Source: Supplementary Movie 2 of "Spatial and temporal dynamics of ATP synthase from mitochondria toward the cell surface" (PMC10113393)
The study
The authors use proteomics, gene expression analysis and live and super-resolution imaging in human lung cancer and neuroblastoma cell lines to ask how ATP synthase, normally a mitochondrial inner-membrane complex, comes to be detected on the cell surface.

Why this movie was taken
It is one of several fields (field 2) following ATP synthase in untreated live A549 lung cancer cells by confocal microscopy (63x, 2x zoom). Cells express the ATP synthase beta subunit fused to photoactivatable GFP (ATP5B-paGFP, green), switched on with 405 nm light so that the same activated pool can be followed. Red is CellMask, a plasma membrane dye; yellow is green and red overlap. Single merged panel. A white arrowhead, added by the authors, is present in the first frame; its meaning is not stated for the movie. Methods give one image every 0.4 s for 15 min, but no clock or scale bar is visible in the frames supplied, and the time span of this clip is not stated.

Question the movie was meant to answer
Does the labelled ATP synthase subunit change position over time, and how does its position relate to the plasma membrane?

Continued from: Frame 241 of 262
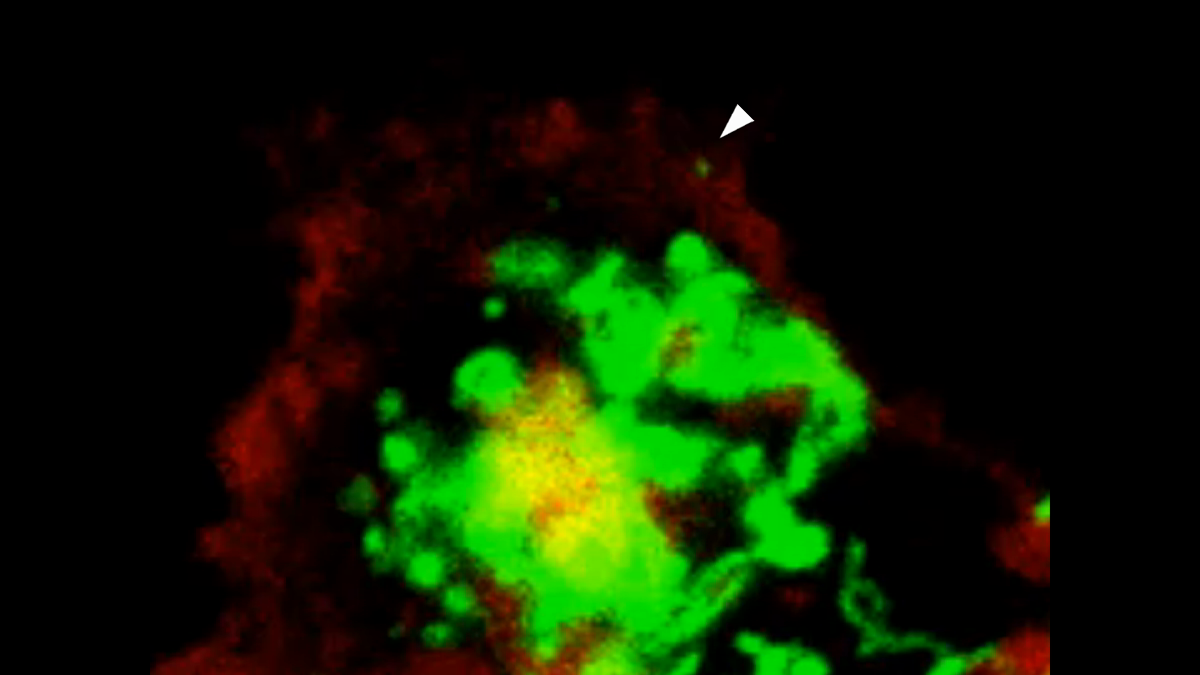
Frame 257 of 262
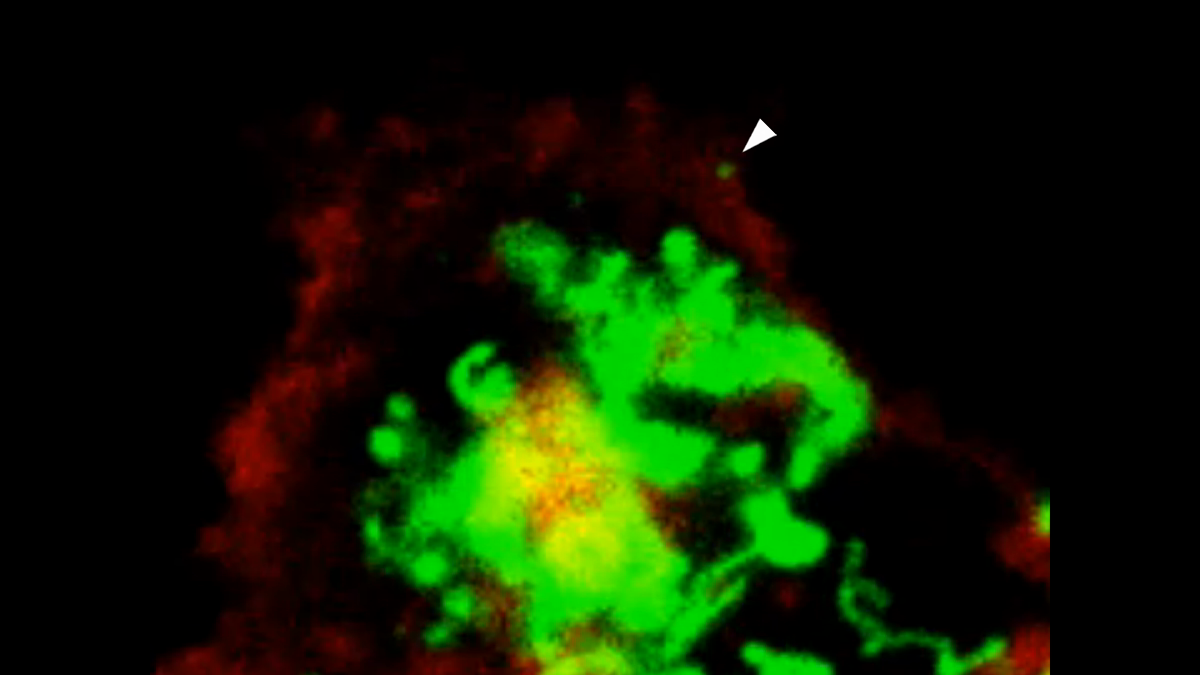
The ATP5B-positive dot moves sideways to the CellMask-rich flank edge, staying dim and compact. The fainter second dot, well away from it, shifts in the same direction by nearly the same distance, while the flank membrane barely moves and the dot's old rounded neighbour moves the other way. Shared movement of the peripheral cytoplasm therefore explains this step better than transport of the dot alone. The dot has now reached this margin and left it before, so it looks like a small, probably mitochondria-derived body hovering near the membrane. Docking or insertion is not shown.

The globe on the shoulder of the central mass, on the side away from the arrowed flank, opens into a C-shaped curl around a dark centre. It may be a curled mitochondrion. Another possibility is a hollowed one: in MEFs and HeLa cells, mitochondria that lose their membrane potential become spheres, often indented, that look like rings in an optical section [PMC5762872]. Nothing here reports membrane potential or oxidative stress, and a change in focus could also reveal the hollow. Nearby, one small body disappears as the upper patch gains a slanting link to the cluster, through fusion, overlap or focus. These changes arrive in one step and then hold, so rates remain unknown.

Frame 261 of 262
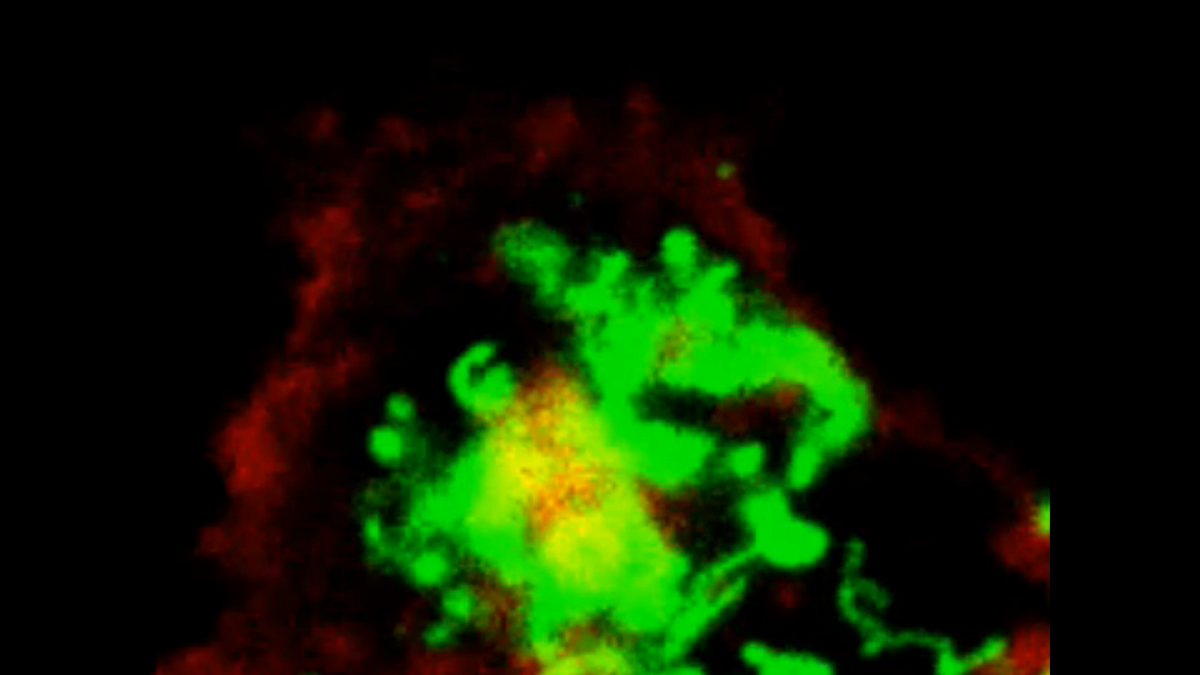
The labelled ATP synthase pool does not visibly change in this last interval. The ATP5B-positive dot stays compact at the CellMask-rich flank edge, and the fainter second dot, the C-shaped mitochondrion and the tubules keep their places. Only the authors' arrowhead disappears. The fine grain of both signals is unchanged, so this is probably the final time point being held, and the dot's stillness is not evidence of docking.

The clip therefore ends with a small, probably mitochondria-derived body at the cell margin, farther from the main mass than at the start, if the same dot was followed throughout. It got there with reversals and partly alongside other bodies, so motor transport and shared cytoplasmic movement both remain possible. Most labelled subunit stays in the deeper mitochondrial network. Delivery to the cell's edge is plausible, but fusion with the plasma membrane, or exposure of the subunit outside the cell, is not shown.

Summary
ATP5B is normally imported into mitochondria and helps form the catalytic head of ATP synthase on the inner membrane. In this A549 cell, most photoactivated subunit stays in a deep mitochondrial network that keeps remodelling. The clip is 14 images, each held for 18 or 19 frames, so notes locate events by frame only; real times and speeds are unknown.

At frame 1 a lobe tapers to a tip near the CellMask-stained flank. By frame 20 a small dot stands at that tip. Over frames 49–95 it touches and leaves its rounded neighbour, and from frame 95 the signal between them is close to background. Over frames 114–183 it moves outward to the margin, with one sideways and slightly inward step, while the neighbour stays behind. Over frames 201–261 it shifts within the margin, ending at the flank edge. The rounded neighbour never clearly detaches from the main mass; a dimmer bridge remains. Elsewhere, bodies separate and join, as fission, fusion or overlap in depth would produce.

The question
The movie answers this partly. Labelled subunit does change position: a compact ATP5B-positive dot goes from beside its lobe (frames 1 and 65) to the CellMask-stained margin (frames 132, 201 and 261). Its distance from the centre of the rounded neighbour more than doubles between frames 20 and 261, from a little over one neighbour-width to about three. The fainter second dot, detectable from frame 1, moves inward by a similar distance up to frame 201 while the outer edge barely moves. Whole-cell drift therefore cannot explain the outward travel, but small bodies near the edge evidently move both ways. Some steps, including the last, were shared by both dots, as local cytoplasmic movement would produce.

The identity of the dot across skipped time is assumed. Most subunit stays deep. Overlap at the margin does not show fusion, spreading or exposure outside the cell, so mitochondrial delivery to the surface is plausible but unproven.

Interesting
First, a mitochondria-like body on the peripheral side appears to change partners: it is joined to the large rounded body at frame 201, then to the upper cluster, with a gap from the rounded body, by frame 261. This could be transient fusion or mere contact. Confidence is low to moderate; activating paGFP in one partner and watching for transfer of signal in z-stacks would tell.

Second, a rounded lobe on the shoulder of the central mass swells to a globe with a dimmer centre (frames 201–241), then becomes C-shaped (frames 245–261). In other cells, uncoupled mitochondria become indented spheres that look like rings in section [PMC5762872], so local loss of membrane potential, perhaps from light, is possible; a curling tubule or a change in focus is too. The shape is clear, its cause uncertain. A membrane-potential dye, lower light doses and z-stacks would test it.

Third, bright ATP5B-positive material appears in CellMask-rich cytoplasm at the far flank from frame 170 onward. It looks like a second peripheral arrival, but Supplementary Movie 1 is a wider view of the same cell over the first seven images and shows a large labelled cluster just outside this field. It is probably the edge of that cluster. Whether any subunit is exposed outside the cell there would need antibody staining without permeabilisation.

